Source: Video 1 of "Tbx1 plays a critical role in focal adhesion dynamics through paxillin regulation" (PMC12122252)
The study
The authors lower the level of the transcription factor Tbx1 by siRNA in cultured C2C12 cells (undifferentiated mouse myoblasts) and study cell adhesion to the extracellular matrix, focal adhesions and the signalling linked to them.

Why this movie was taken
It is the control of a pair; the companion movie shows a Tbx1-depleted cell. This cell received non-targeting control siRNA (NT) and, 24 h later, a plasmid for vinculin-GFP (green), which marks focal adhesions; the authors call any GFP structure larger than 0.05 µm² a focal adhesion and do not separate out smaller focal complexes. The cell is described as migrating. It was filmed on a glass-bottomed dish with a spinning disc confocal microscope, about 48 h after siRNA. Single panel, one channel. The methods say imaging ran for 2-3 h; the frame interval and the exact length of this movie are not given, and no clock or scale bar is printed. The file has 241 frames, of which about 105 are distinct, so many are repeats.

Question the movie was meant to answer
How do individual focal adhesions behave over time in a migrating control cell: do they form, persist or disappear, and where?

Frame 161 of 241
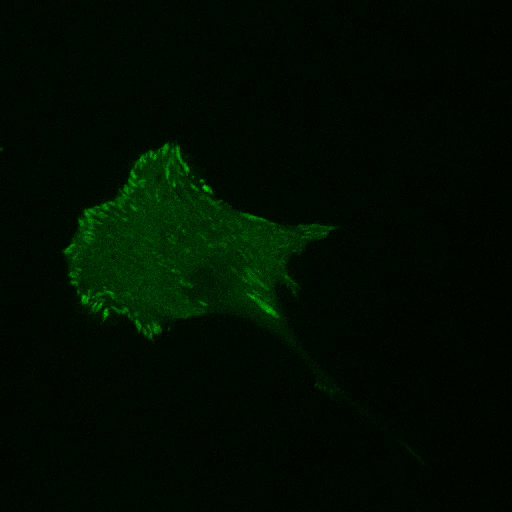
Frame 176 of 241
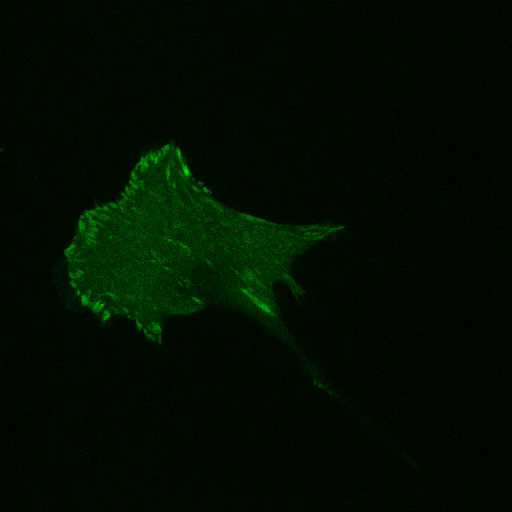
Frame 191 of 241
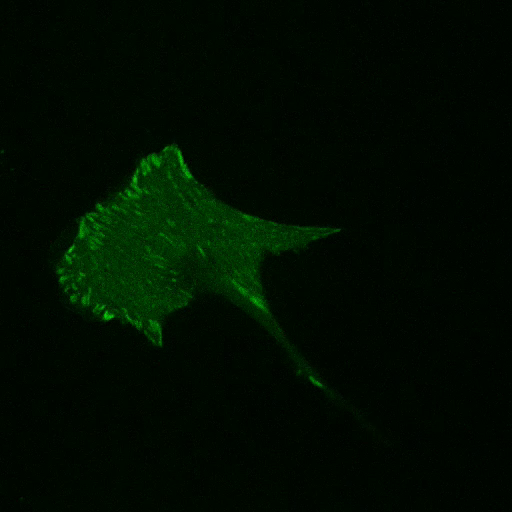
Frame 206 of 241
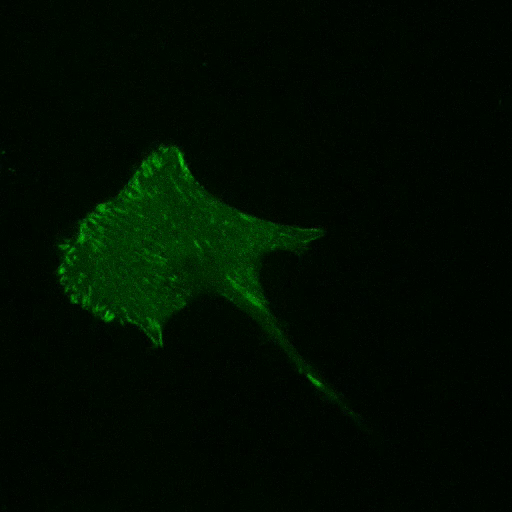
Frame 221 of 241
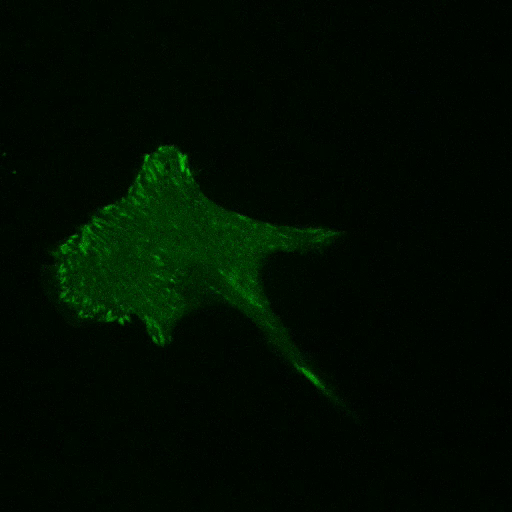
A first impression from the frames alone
New adhesion built in a retracting tail before the far contact is lost, while the old rear adhesion fades. Seen: a faint patch appears midway along the tail at 161, beside a small side nub. It strengthens by 191, when the far streak disappears and the tail end draws in, and then lengthens mainly toward the body. Meanwhile the main tail-base streak dims and becomes diffuse. Known: rear adhesions are usually described as sliding or disassembling so the tail can release. Inference: the tail may assemble an intermediate anchor and step its grip rather than simply let go, with load passing from one site to another. Caution: the far streak and the mid-tail patch become clear in the same step (158 to 161), so a focus change could have revealed an existing contact.

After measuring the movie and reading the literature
A trailing cell tail re-anchors before letting go
In the one migrating mouse myoblast that could be examined, a small sideways bulge on the thin trailing tail formed a new attachment to the glass before the tail tip came loose, and the older attachment at the tail base later faded; whether one caused the other was not tested.

This rests on one tail in one control cell. Force, tail height and frequency could not be tested, so the sequence is seen but its cause is not.

As the myoblast moves up and left it drags a long faint tail. The file holds only 25 real time points, one per ten frames; 'frame 161' is time point (TP) 17. Up to TP16 the tail is straight and the later patch site is empty, within 0.6 grey levels of background. At TP17 a nub projects sideways from the tail with about four vinculin dots. The dots become one streak whose contrast rises about 35-fold, its far end nearly still while its near end extends about 7 um towards the body. That is the usual growth of a pulled adhesion (established knowledge). The tail is bent at or near the nub by 7-11 px at TP17-19, which suggests that the nub holds it, although part of the bend is the nub's own membrane and the bend decreases later.

The tip contact disappears three time points after the patch starts: 8.1 at TP19, 0.2 at TP20, and the tail end jumps inwards about 9 um. 'Before the far contact is lost' is therefore correct. The focus caution is largely answered: front sharpness is unchanged, the nub lies outside the earlier tail outline, and the tip contact was already visible at TP11-14.

The base streak slid and brightened until TP16, then faded from 75 to 20 while front adhesions stayed at 60-67. The peak turned down in the step the patch appeared, which first looked like load transfer. But the summed contrast lost only a tenth by TP19 and most of the rest after the tip released. Ordinary ageing of a sliding rear adhesion, or slackening after release, explains this at least as well.

Other rear protrusions appeared in the same period; of about four nubs or dots seen by eye, one became a lasting separate adhesion.

Video 2 has no comparable tail, so neither repetition nor Tbx1 dependence can be tested. The source paper's text passages, Fig. 1, Fig. S1 and review file do not mention the tail. The nearest paper opened, PMC11217342, shows sliding then disassembly but no tail anchor; it cites Rid et al. 2005 on the origin of trailing adhesions, which I recall as describing adhesions born in small rear protrusions but could not read. I therefore rate this a real, clear example of a known kind; only the order, anchor first and tip release second, in one tail might add anything.

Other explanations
1. Focus or tail height reveals an old contact (0.08). For: tail near the body was blurred and faint before TP17, and the tip brightens in the same step (4.5 to 9.7). Against: front focus unchanged, nub outside the earlier outline, growth through TP24. A tail that lowered onto the glass and then adhered would still be building a new contact.
2. Base streak fades simply because a long-sliding rear adhesion ends its life as the body advances (0.6 for the fading). For: it slid for over 10 time points first, and most loss is late and gradual. Against: peak contrast turned from rise to fall in the step the patch appeared. Tip release relaxing the tail is a further possible cause.
3. The rear as a whole becomes protrusive (0.5, compatible with the best reading). The right corner extends, a flank nub appears at TP17-19 and is withdrawn by TP20, and ruffles on the tail at TP22 leave no lasting adhesion. A small dot beside the patch (contrast 10 at TP19, 26 at TP20) was lost or merged by TP21. So of about four rear protrusions or dots seen by eye, one became a lasting separate adhesion.
4. Bleaching or display change (below 0.03): front adhesions 60-67 throughout TP16-25.
5. Compression artefact (below 0.02): background noise alternates (sd about 1.9 and 2.3), but growth spans both.

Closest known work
NEAREST OPENED: PMC11217342 (keyword passages). Same: adhesions slide towards the body and then disassemble, like the base streak. Differs: triggered by optogenetic KANK1; no tail, no new mid-tail anchor. What is left as new beside it is only the order of events in one tail: side-nub adhesion first, tip release later, then base fading.
NEAREST IN TOPIC, NOT OPENED: Rid et al. 2005 (Cell Motil Cytoskeleton 61:161), 'The last but not the least: the origin and significance of trailing adhesions in fibroblastic cells'; its existence is confirmed from the reference list of PMC11217342. From memory (a lead, not a test) most trailing adhesions arise in small lateral or backward protrusions at the rear, enlarge by sliding and fusion, and are regenerated after retraction. If so, little here is new.
PMC10920918 (opened): retraction fibres and other non-canonical adhesions, in C2C12 among others, lack focal adhesion machinery; here the patch has vinculin.
PMC8921176 (opened): more trailing-edge adhesions block retraction after ITGBL1 loss; no intermediate anchor in passages read.
PMC7380942 (opened): Rho/Rac waves reach the rear before retraction; a possible source of rear protrusion.
PMC6635457, PMC7407199, PMC5385055, PMC6435757 (opened): nothing equivalent in matched passages.

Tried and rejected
Global defocus, bleaching, repeated frames and stage drift were tested as causes and rejected; front-region registration shifts are under 1 px per step late in the movie, against a 51 px tail retraction. Fig. 1B labels were rejected as a clock. Video 2 was rejected as a test of repetition. A sharp switch between base streak and patch was tested with a segmentation-free sum and not supported. Ten searches did not return Rid et al. itself.

